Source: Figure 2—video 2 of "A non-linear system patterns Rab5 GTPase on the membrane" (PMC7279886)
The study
The authors mix purified proteins with synthetic membranes to test what controls how the small GTPase Rab5 is recruited to and arranged on a membrane. There are no cells. Silica beads 10 µm in diameter carry a supported lipid bilayer with a lipid mix modelled on early endosomes.

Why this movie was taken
It is the photobleaching (FRAP) experiment. Beads were incubated for 15 min at 23 °C with 10 nM GFP-Rab5/GDI, 1 µM GDI, 100 nM Rabex5/Rabaptin5 and 1 mM GTP. The whole bead was then bleached and imaged at 1 min intervals for 15 min. One panel: one bead in a gridded 3D box, presumably the GFP-Rab5 signal in false colour (dark blue low, yellow to red high; no colour key given). No clock or scale bar is visible in the two frames seen; grid spacing is not stated. The first frame is probably before bleaching, but the bleach frame and the timing of each movie frame are not given. The faint horizontal band below the bead is not explained in the paper.

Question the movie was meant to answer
What happens to the GFP-Rab5 signal on the bead after bleaching, and where on its surface?

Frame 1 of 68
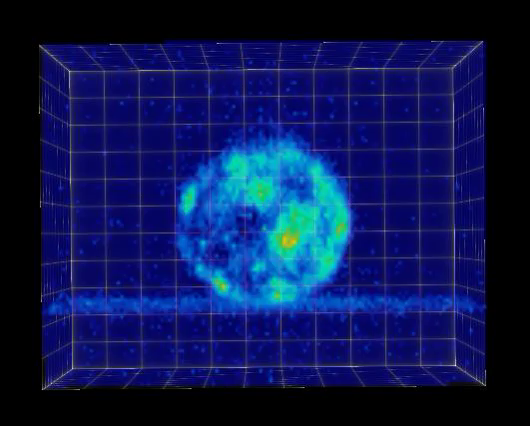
Rab5 has been rebuilt here as a minimal recruitment system on an early-endosome-like bilayer around a 10 µm silica bead. GDI keeps prenylated, GDP-bound GFP-Rab5 soluble by shielding its lipid tails. From other work, Rab5 released at a membrane is loaded with GTP by Rabex5, and GDI then extracts it poorly. Rabaptin5 binds both Rab5-GTP and Rabex5, so active Rab5 can retain its own activator and promote further recruitment nearby (PMC2821916). No GTPase-activating protein was listed, so inactivation probably depends on Rab5's slow intrinsic hydrolysis.

In this frame, probably before bleaching, Rab5 already occupies the membrane unevenly. Discrete patches, several with a more intense core, stand out from a weaker surrounding signal, while one broad poorly occupied region carries only about half the bead's average signal on the display scale. That fits locally reinforced recruitment, although one frame cannot exclude lipid heterogeneity, bilayer defects or protein aggregation. The faint sheet beneath the bead may be GFP-Rab5 on the chamber floor, but its origin is unknown.

If bleaching the whole bead is complete, it leaves no fluorescent membrane pool, so lateral diffusion cannot restore total signal and new fluorescence must come from solution. Even if some survives, only a rise in the bead's total would show net recruitment. Recovery within existing patches would suggest that they exchange Rab5 or still recruit it, whereas recovery elsewhere would suggest newly formed sites.

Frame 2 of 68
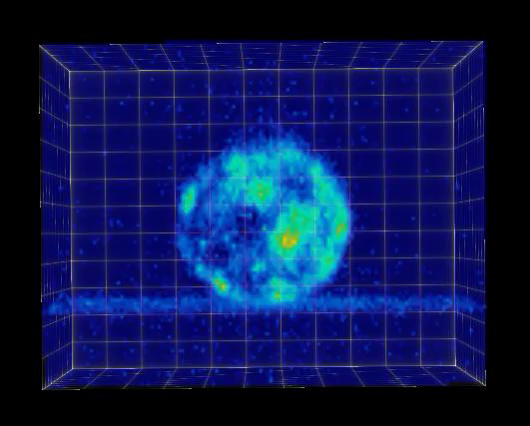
Rab5 shows no visible change on the membrane: every patch, intense core and poorly occupied region is where it was, at the same intensity, and bleaching has not yet occurred. Even the faint specks in the surrounding solution are unchanged, although freely diffusing protein and detector noise should differ between separate acquisitions. This is therefore probably the same volume shown again, which would fit 68 movie frames covering only about 16 one-minute time points.

The match therefore cannot be taken as evidence that the Rab5 patches are stable or immobile. Individual molecules could be exchanging with the GDI-bound pool in solution while patch shape stays constant, and a repeated image would not reveal it. The pattern serves only as the reference for comparing where fluorescent Rab5 returns after the bleach.

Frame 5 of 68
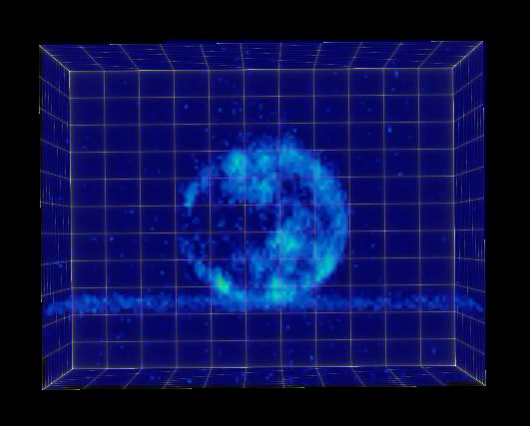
GFP-Rab5 fluorescence falls by roughly half across the whole bead, which fits the bleach having occurred between these frames. Bleaching destroys GFP's fluorescence but need not remove Rab5, so dark molecules probably still occupy the membrane. The sheet beneath the bead dims too, clearly beside the bead and hardly at all at its far end on one side. Some of the bleaching light therefore probably spread beyond the bead, but the uneven loss argues against a simple general drop in signal.

The remaining signal largely keeps the earlier map: patches near the top, at centre, and along the lower rim are dimmer but in place, and the poorly occupied region is now almost dark. The intense cores at centre and on the side rim have largely gone, while the lower-rim patches keep about three-quarters of their signal. This could be incompletely bleached Rab5, fresh GFP-Rab5 already delivered from GDI to the same sites, or both; uneven bleaching could explain the regional differences.

This volume is the baseline, so only a later rise above it would show net recruitment from solution.

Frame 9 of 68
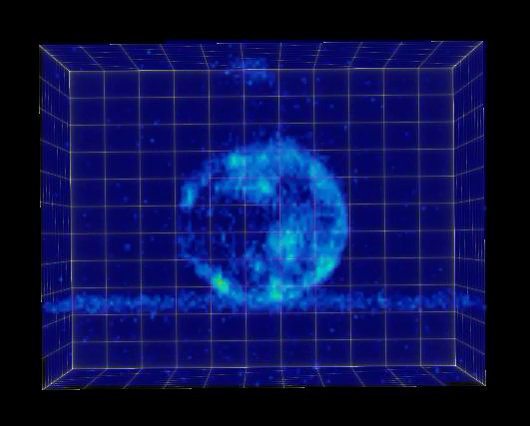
Rab5 begins to return to the membrane, with signal up modestly over most of the bead and clearest at sites it already occupied. The lower patch of the upper group, the small patch on the upper side rim and the most intense lower-rim patch gain, and the central patch looks a little fuller. The poorly occupied region stays nearly dark. The change is uneven, since the uppermost patch has become smaller.

A gain over most of the bead fits fresh GFP-Rab5 arriving from the GDI-bound pool where Rabex5/Rabaptin5 remain active. Redistribution of incompletely bleached Rab5 could brighten individual cores, but would not raise the bead's total. The sheet below also brightens slightly in this step, however, so a small general gain in signal cannot be excluded from this volume alone.

The solution specks have now changed, supporting the idea that each volume is repeated, apparently for four frames. This step is therefore probably one minute.

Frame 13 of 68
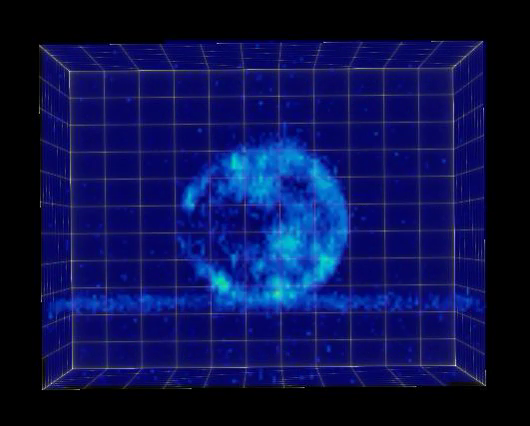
Rab5 keeps returning in a second small step: most of the membrane brightens slightly while the sheet below dims, so the rise is unlikely to be a general gain in signal. About a tenth of the fluorescence lost in the bleach is back, on the display scale. Net delivery of GFP-Rab5 from the GDI-bound pool is the simplest source, since rearrangement of surviving fluorescent Rab5 would not raise the bead's total.

Individual cores fluctuate against this trend. The lower patch of the upper group loses its compact core and becomes more diffuse, and the most intense lower-rim patch dims. This could reflect lateral mixing within a patch, Rab5 loss or low-signal noise, so single cores are poor guides to recovery.

The return is slow, which makes sense if much of the bleached Rab5 is GTP-bound, resists GDI extraction and still occupies the patches. The broad map persists: the same membrane regions carry Rab5, while the poorly occupied region stays nearly dark, with no sign of recruitment at a new site.

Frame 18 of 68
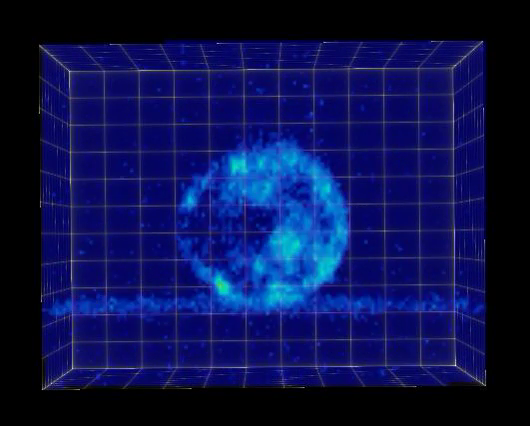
Rab5 makes a clear bead-wide gain in this step, bringing the return to almost a fifth of the signal lost in the bleach. The central patch becomes fuller, the uppermost patch broadens, and the rim opposite the poorly occupied region brightens together with the membrane between it and the centre. The sheet below stays about the same, so this is not a general gain in signal.

Some cores move the other way: the bottom patch loses its compact core and spreads, while the small patch on the side rim changes little. The lower-rim patch bordering the poorly occupied region regains a sharper core, but a core this small could be noise or local rearrangement of incompletely bleached Rab5.

The gains fall mainly on membrane that already carried Rab5, as expected if Rabex5/Rabaptin5 retained there capture and activate Rab5 delivered by GDI. The poorly occupied region remains nearly dark, so Rab5 has not nucleated a clear new domain there.

My four-frame estimate needs a small correction: this last volume was held for five, so the step is still probably one minute.

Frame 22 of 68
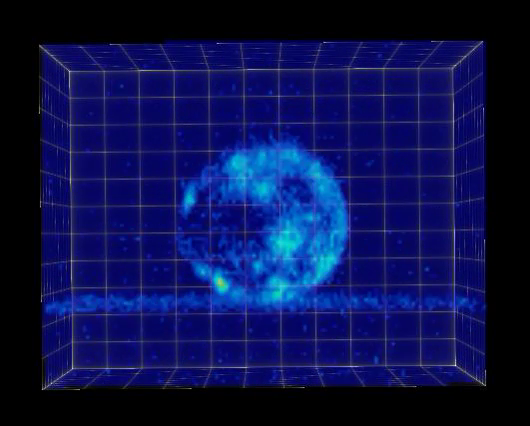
Rab5 pauses in its return across the bead, holding the earlier gain while one established site gathers signal: the lower-rim patch bordering the poorly occupied region has a more intense core for the second volume running, without becoming noticeably larger. The central patch strengthens a little further, and the bottom patch and the lower patch of the upper group become more compact. Against this, the uppermost patch weakens.

Two consecutive gains at the lower-rim site fit GDI delivering fresh GFP-Rab5 to membrane where Rabex5/Rabaptin5 are retained, with dark Rab5-GTP perhaps helping to hold them in place. However, with the bead's total flat, surviving fluorescent Rab5 gathering into a tighter core would look much the same. The poorly occupied region gains nothing measurable, so Rab5 still favours its old sites over new ones.

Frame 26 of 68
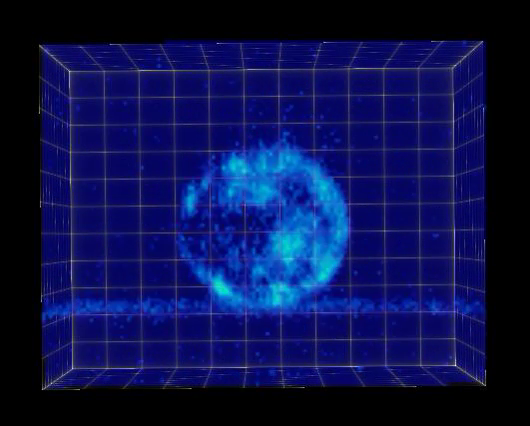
Rab5 has not kept building up at the lower-rim patch bordering the poorly occupied region: its intense core is gone, and the signal is weaker and spread more evenly along the rim. The two consecutive gains there were therefore weaker evidence for sustained recruitment than I suggested. GFP-Rab5 may have spread within the patch or left it, but with so few fluorescent molecules, fluctuation remains a plausible explanation for both the rise and the fall.

The central patch roughly holds its earlier gain without rising further, while the lower patch of the upper group again loses its compact core. The bead as a whole also adds nothing in this step, yet it keeps the gain made in the first three minutes, so the return has paused rather than reversed. Arrival, loss and bleaching during imaging may be nearly balanced for the moment. The patches keep their locations while their cores flicker, so something probably still marks those sites, perhaps dark Rab5-GTP with retained Rabex5/Rabaptin5. The poorly occupied region carries only scattered faint signal.

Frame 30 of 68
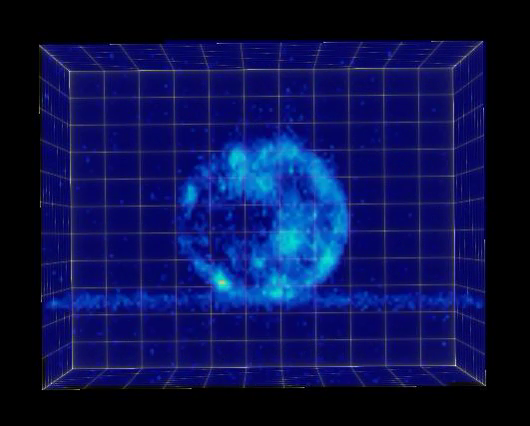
Rab5 again reaches a peak at the lower-rim patch bordering the poorly occupied region, where a tiny core is now more intense than the whole patch was a minute earlier. The core keeps returning to this site, so GFP-Rab5 is probably held there repeatedly, perhaps where Rabex5/Rabaptin5 are most concentrated. Still, random fluctuation would also peak most often in the densest patch, and the core is only a few image elements across.

Rab5 also resumes a small gain across the bead, with slightly more signal along the rim near the central patch, while the central patch holds its level. The sheet below is no brighter, and total signal stays well above the first post-bleach volume, which together favour slow net delivery from the GDI-bound pool. The upper patches look rearranged, but the bead and the sheet below have shifted together, so drift may account for part of this. The core of the poorly occupied region still carries very little fluorescent Rab5.

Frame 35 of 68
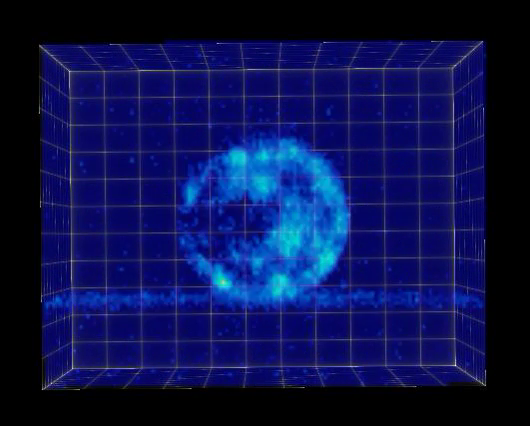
Rab5's slow return continues with a clearer step, because several established sites now carry more signal at once. The upper patches are brighter and joined by a more continuous weak signal, with a compact core restored in the lower one. The bottom patch is more consolidated, and the membrane from the centre to the nearby rim fills further. The sheet below is no brighter, so a general gain in signal is unlikely. GDI probably delivers fresh GFP-Rab5 wherever Rabex5/Rabaptin5 remain, including the weaker membrane around the patches. More than a quarter of the signal lost in the bleach is now back on the display scale.

The change is not uniform: the central patch spreads rather than intensifying, and the side-rim patch dims. The lower-rim core is weaker but has stayed in the same place for a second volume, which favours a fixed site over random flicker, whether from retained activator or an immobile protein cluster. The poorly occupied region remains nearly dark, so recruitment still follows the old map.

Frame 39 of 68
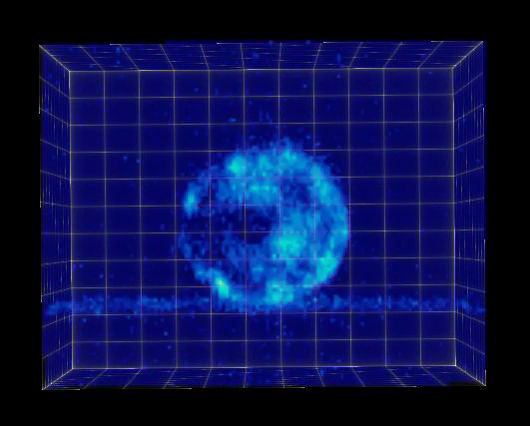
Rab5 appears to be holding its return: most established sites keep the signal gained a minute ago, and some add to it. The central patch gathers into a broader, more intense core, the small patch on the side rim brightens, and the patch on the opposite lower rim extends along the membrane. The sheet below is no brighter, so continued delivery of GFP-Rab5 from the GDI-bound pool is the likelier source, although with the bead's total nearly level, gathering of surviving fluorescent Rab5 could sharpen single cores.

Exchange within the patches is still uneven. The lower patch of the upper group flattens and loses its core, the bottom patch spreads, and the lower-rim core fades and stretches along the rim. That core shifts with the bead and sheet, so it keeps its place on the membrane. Fluorescent Rab5 remains scarce in the poorly occupied region, so recruitment probably still depends on activator retained at the old sites.

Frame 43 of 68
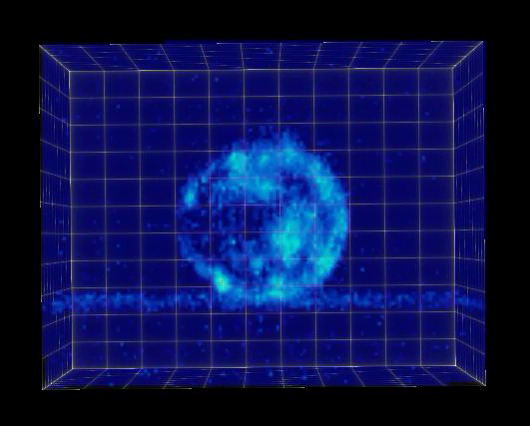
Rab5 keeps its return without a clear further rise across the bead, but the central patch, the site I picked out earlier, holds its signal and extends along the membrane, so its core is now longer and about as intense. A gain lasting for several minutes there is harder to explain as noise, and favours GDI delivering GFP-Rab5 to membrane where Rabex5/Rabaptin5 are retained. Spreading of fluorescent Rab5 already in the patch could still account for its new shape.

The lower-rim patch thickens around its core and stays at the same place on the membrane as bead and sheet shift together. Other sites give some signal back: the bottom patch flattens along the rim, and the side-rim patch and the opposite lower rim dim slightly. Faint specks now enter the poorly occupied region, and its average signal rises a little, but they are scattered and do not form a patch. Isolated Rab5 may land there without enough activator to build a domain, though noise could look the same.

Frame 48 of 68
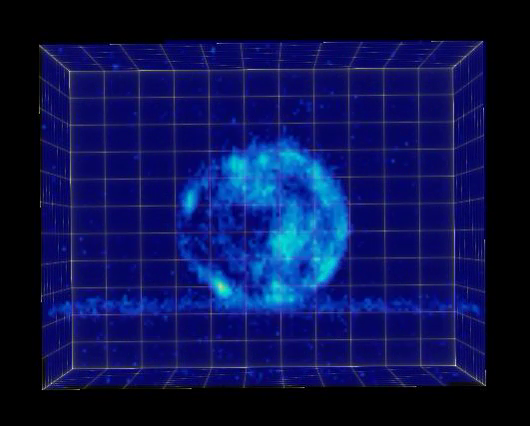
Rab5 is gaining again across the bead, most sharply in the lower-rim patch, whose small core peaks once more, about as intense as at its two earlier peaks rather than above them. The side-rim patch also strengthens and lengthens, and weak signal fills more evenly between the upper patches. The sheet below is about as bright as before, so the gain belongs to the bead. Separated patches rising together favour GDI delivering fresh GFP-Rab5 where Rabex5/Rabaptin5 remain, and about a third of the signal lost in the bleach is now back on the display scale.

Rab5 in the central patch pulls back from its elongated shape into a compact core of similar intensity, so last minute's extension was probably rearrangement or noise rather than growth. The lower-rim core is only a few image elements wide, and tightening of surviving fluorescent Rab5 could contribute there.

The poorly occupied region carries a slightly denser haze of faint signal, but its brighter specks have not persisted. Rab5 may land there briefly, without nucleating a new domain.

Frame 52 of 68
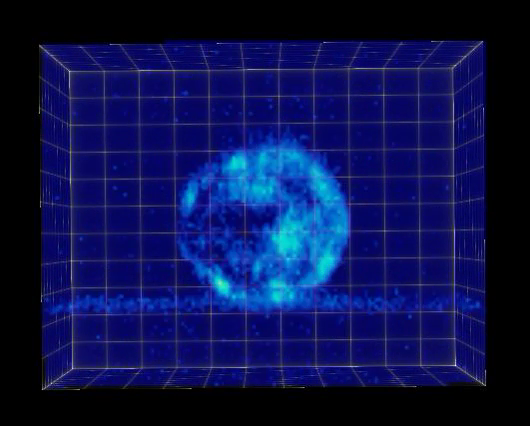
Rab5 holds the signal it has regained without a clear further rise across the bead, and it becomes more concentrated within some established sites. The central patch tightens into a more intense core, and the bottom patch gathers into a compact spot. Meanwhile the lower-rim core gives back some of last minute's gain, the side-rim patch weakens, and one upper patch dims as another becomes better defined. These opposing changes fit slow exchange plus rearrangement or noise better than a new burst of delivery from the GDI-bound pool.

Rab5 still lacks most of its pre-bleach intense cores roughly eleven minutes after the first post-bleach volume. That would be expected if much dark, GTP-bound Rab5 still occupies the patches and resists GDI extraction, although bleaching during imaging could also limit recovery.

The denser haze in the poorly occupied region has thinned in its upper part, but the region as a whole keeps nearly all of its gain since the bleach. Fluorescent Rab5 is therefore probably returning there too, at a low level and without forming a domain.

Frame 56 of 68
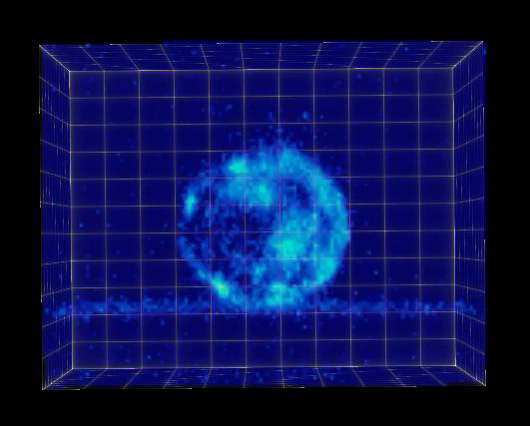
Rab5 adds a small further gain across the bead while local cores redistribute within established sites. The central patch broadens toward the nearby rim at about the same peak intensity, and the uppermost patch, the patch below it and the side-rim patch each gather into a tighter core. Meanwhile the bottom patch flattens and the opposite lower rim loses its compact core. The rise in total signal fits continued slow delivery from the GDI-bound pool, whereas the changing core shapes may reflect GFP-Rab5 mixing within patches or noise at this low signal.

The lower-rim core stays at the same place on the membrane as bead and sheet again shift together, and it is about as intense as a minute ago. Its persistence over several volumes points to a retained site, probably a cluster of Rabex5/Rabaptin5 and Rab5, though protein aggregation is not excluded. The poorly occupied region carries only weak, scattered signal, though slightly more than a minute ago, and still forms no domain.

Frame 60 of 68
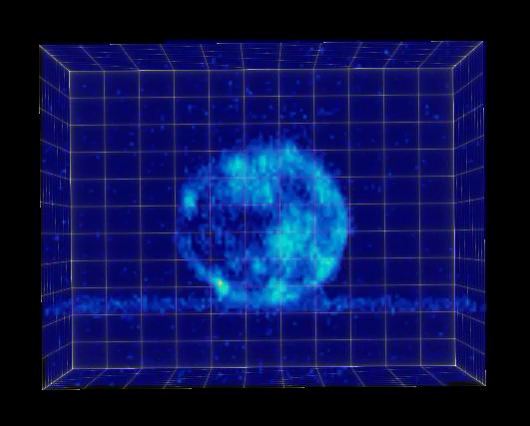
Rab5 gains a little again across the bead and concentrates further at the lower-rim site, where a tiny core now stands out more sharply than a minute ago while its surrounding patch stays about the same size. GDI may be delivering more GFP-Rab5 to a retained Rabex5/Rabaptin5 cluster there, or fluorescent Rab5 already in the patch may be tightening. The peak spans only a few image elements, so its exact height is uncertain.

Elsewhere, the opposite lower rim regains a compact core, the bottom patch strengthens, and weak signal fills the membrane between the rim and the central patch. The central patch spreads and the upper patches become more diffuse. Solution specks are also a little stronger, while the sheet changes little, so a slight general gain may contribute to the faint filling in this one volume. Rab5 still builds no domain in the poorly occupied region, and most pre-bleach cores have not returned, consistent with slow, incomplete exchange.

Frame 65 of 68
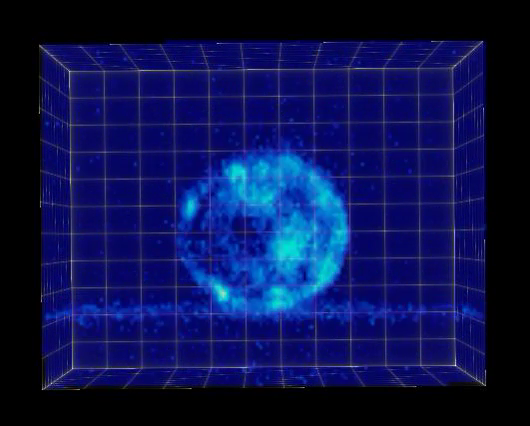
Rab5 ends this interval concentrated at its established sites, with no further net rise across the bead. The central patch and one upper patch tighten into more compact cores, and the side-rim patch lengthens. The solution specks fade again while the bead keeps its total, so the gain a minute ago was not merely a general increase in signal.

The lower-rim core loses its sharpest peak but stays fixed to the same membrane as bead and sheet shift, so the grid line did not create it.

Roughly fourteen minutes after the first post-bleach volume, about a third to two-fifths of the lost signal has returned on the display scale, whose relation to protein amount is unknown. Strongly and weakly occupied membrane recover a broadly similar share of what they lost, so the old map is redrawn. That favours GDI delivering GFP-Rab5 to sites still marked by Rabex5/Rabaptin5, with slow exchange probably because GTP-bound Rab5 resists extraction. Ongoing net recruitment could add to exchange, and redistribution of incompletely bleached Rab5 may sharpen individual cores. The poorly occupied region has also regained a faint haze, with no new domain.

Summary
Rab5 patches are rebuilt here from purified parts. GDI carries GFP-Rab5 in solution, and from other work Rabex5 loads it with GTP while Rabaptin5 links Rabex5 to active Rab5, so occupied membrane recruits more (PMC2821916). Before bleaching (frames 1–2), Rab5 sits in discrete patches with intense cores beside a region carrying about half the average signal. By frame 5 the bleach has dimmed the whole bead by roughly half but left a weak version of the same map. Times below count from that volume, using one-minute volumes shown for four or five frames each. GFP-Rab5 returns from the first minute: bead-wide signal climbs over about 3 min (to frame 18), pauses to about 5 min (frame 26), then rises in small steps to about 13 min (frame 60) and holds at 14 min (frame 65). About a third to two-fifths of the loss is regained on the display scale, and most intense cores have not returned. Dark, GTP-bound Rab5 still occupying the patches probably limits exchange, although bleaching during imaging could also hold the signal down.

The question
GFP-Rab5 falls across the bead, then returns slowly and incompletely, redrawing the map it had before. Over nine-tenths of the bead's projected surface ends brighter than just after the bleach, and strongly and weakly occupied membrane each regain roughly 30–40% of what they lost. The absolute gain is therefore largest at the old sites, and no new domain forms. The sheet below dims through the movie while the bead brightens, so the recovery is not a general gain in signal, and because the total rises it needs delivery from outside the bead, most simply from solution. Single cores are poor evidence, since they flicker as much from minute to minute as they gain. The colour scale may not be linear, so the percentages are approximate. A rise could also include net recruitment still under way after the 15 min incubation, not only exchange.

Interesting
1. Sites differ. The lower-rim patch kept about three-quarters of its signal through the bleach, and its core repeatedly peaks (frames 22, 30, 48, 60) at one place on the membrane without a reliable net gain. The central core, the most intense before bleaching, rises steadily but stays well below its starting level. Uneven bleaching, activator density or an aggregate at the rim could explain this. Moderate confidence. Test: label Rabex5/Rabaptin5 in a second colour and bleach single patches.

2. The poorly occupied region also recovers, by about the same share as the patches, yet forms no patch. Rab5 probably lands there without enough activator to build a domain, although the 3D view may let signal from the far side of the bead show through. Moderate confidence in the rise, low in its cause. Test: track single molecules for dwell time inside and outside patches, and check lipid continuity with a membrane dye.

3. Patches hold their places for about 14 min although lipid-anchored proteins can usually diffuse in a fluid bilayer. Activator scaffolding or bilayer defects could pin them. In cells, Rab5 in converged endosomal domains is mostly immobile by FRAP, attributed to its GTP-bound form (PMC8106955). High confidence in the persistence, low in its cause. Test: bleach half a patch, with lipid FRAP on the same bead, and repeat with Rabex5 lacking Rabaptin5.

